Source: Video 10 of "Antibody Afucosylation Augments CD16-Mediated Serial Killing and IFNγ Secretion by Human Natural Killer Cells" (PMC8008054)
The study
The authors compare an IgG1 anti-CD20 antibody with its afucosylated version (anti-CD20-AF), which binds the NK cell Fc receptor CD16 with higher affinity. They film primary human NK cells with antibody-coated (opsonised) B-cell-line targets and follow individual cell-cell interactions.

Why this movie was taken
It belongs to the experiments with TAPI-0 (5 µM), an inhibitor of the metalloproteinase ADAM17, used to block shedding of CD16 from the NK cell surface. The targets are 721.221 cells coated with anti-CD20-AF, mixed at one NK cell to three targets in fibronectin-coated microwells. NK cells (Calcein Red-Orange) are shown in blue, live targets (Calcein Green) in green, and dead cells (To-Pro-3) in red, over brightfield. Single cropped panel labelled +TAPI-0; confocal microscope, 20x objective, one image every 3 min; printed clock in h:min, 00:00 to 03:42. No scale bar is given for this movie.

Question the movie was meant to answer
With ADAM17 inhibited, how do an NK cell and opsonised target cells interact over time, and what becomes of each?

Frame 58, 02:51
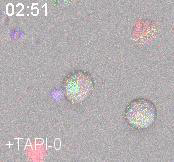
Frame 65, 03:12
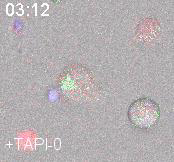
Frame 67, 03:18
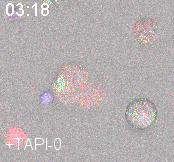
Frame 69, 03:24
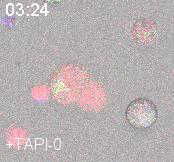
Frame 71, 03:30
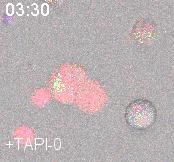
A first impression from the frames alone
NK cell ruptures within about 9 min of its target, after more than 3 h of shared intact contact. Seen: clear To-Pro-3 entry into the target at 03:15-03:18; the NK cell keeps Calcein Red-Orange at 03:21 and is filled with To-Pro-3 at 03:24. The second NK cell, in the same drug and light, keeps its calcein. Known: with ADAM17 blocked, other work reports more NK death, mainly in cells that fail to detach (PMC6122987). Inference: such close timing after hours of stability suggests the deaths are linked, by material from the ruptured target, the NK cell's own granule contents, or a shared trigger. The usual idea of slow CD16 exhaustion does not by itself predict this timing. One pair cannot exclude coincidence.

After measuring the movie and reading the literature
Killer cell dies minutes after its target bursts
In one pair, a natural killer cell stuck to its antibody-coated target for over three hours took up death dye about 9 minutes after the target did, but other killer cells, some given the same drug, outlived bursting targets they were touching, so the target's bursting is not shown to have killed it.

What is still missing comes first: whether the two deaths are linked needs many pairs with re-paired death times, and these movies cannot supply them. Cause and mechanism are untested.

Seen, in 1 of 1 engaged pair: under TAPI-0 an NK cell is on its target from the first frame and never leaves. The target swells from about 03:03 and admits To-Pro-3 at 03:12-03:15. The NK cell excludes the dye up to 03:21 and is full of it at 03:24, while its blue falls. The gap is 9 min at three thresholds and 6 at a fourth. Frame differences are flat and no red cell is near enough to have drifted in.

Two supports are weaker than they look. The second NK cell, offered as a healthy control, breaks into pieces from about 01:39. And the engaged cell's apparent shrinkage is mostly dimming: half-maximum area falls only from 120 to 106 px. That goes against my own first reading that it was plainly dying already.

Counting target ruptures with an attached NK cell: without TAPI-0, 0 of 5 (Videos 3, 4 and 11; three NK cells) is followed by NK death within 12 min. With TAPI-0 it is 2 of 4: this pair and the last target of Video 12, against an earlier target in Video 12 and the pair in Fig. 5B, where the NK cell is blue 25 min after its target is red. These are selected, non-independent events, and the difference could be chance (p about 0.17). An ambiguous rupture in Video 12 and an NK cell at the edge of Video 2 could not be scored and might favour a link. A free NK cell in Video 2 reddens with no target bursting beside it. So target rupture alone does not suffice in either condition.

The source paper cites this movie for failed detachment; the passages, Figs 4 and 5 and legends I read do not report NK death. PMC6122987 already reports that TAPI-0 raises contact-related NK death from 23% to 38%, mostly in cells that fail to detach. What remains new is one clear timing.

My judgement: activation-induced death of a trapped NK cell is most likely (about 50%, inferred); a link to target rupture is about 28%.

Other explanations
1. Linked deaths: target contents, retained perforin or stress from target swelling damages the attached NK cell (about 28%). For: the 9 min gap; 2 of 4 TAPI-0 ruptures; NK-target centre distance grows from about 16 px (f41) to 33 px (f68). Against: 0 of 5 without TAPI-0, and 2 of 4 TAPI-0 ruptures outlived. Cause untested.
2. NK autolysis by its own granules (about 12%). For: NK membranes need dense lipid packing to survive degranulation (PMC8330931). Against: does not predict a delay over 3 h; granule release not imaged.
3. A separate dead cell lands on or hides the NK cell (about 7%). For: red body (234-469 px) is larger than the blue one; blue crescent persists. Against: no source in the field, raw blue drops in the same frame, and dead cells here swell.
4. Display or splice artefact (about 3%). Against: frame differences flat at 12-13 over f60-75; only this cell changes in that step.

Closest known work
PMC6122987 (passages opened) is nearest: TAPI-0 increases NK death after target contact, mostly in cells failing to detach, interpreted as activation-induced death/apoptosis. Same: drug, non-detachment, NK death. Left as new: only the 6-12 min interval between target and NK dye entry, in one clear pair with the afucosylated antibody; I found no such timing in the passages read, but did not read the whole paper or watch its Videos 3 and 4.
PMC8330931 (passages opened): NK autolysis during killing when membrane packing is disrupted by 7-ketocholesterol or nystatin; no ADAM17 block, no delay measured.
PMC6881447 (abstract only): CTLs resist their own perforin.
PMC2980494 (opened by keyword, no match).
PMC9754625 (abstract only): glycine blocks NINJ1-dependent rupture; relevant to a test only.

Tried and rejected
My first reading that the NK cell had clearly shrunk for two hours: mostly withdrawn, since half-maximum area falls only 120 to 106 px. Splice or rescaling: flat frame differences. Drifting dead cell: no source found. Visible dye halo reaching the NK cell: red nearby stays 1-5, background level. Second NK cell as a healthy control: it fragments. Video 12 rupture at about 00:41-00:44: not scored, because the NK cell turns pale and round between 00:38 and 00:41 yet its blue is bright again at 01:06, so focus, identity and injury cannot be separated; this could favour a link. Video 2: featured target ruptures only at 02:57-03:00, no follow-up; the left-edge NK cell looks pink inside its ruptured target, so its fate is unresolved and could also favour a link. First Video 3 tracker failed; redone with blue components. In Video 4 some frames show red over the NK cell (up to 23 at f13), which returns negative, so bleed-through from neighbours.

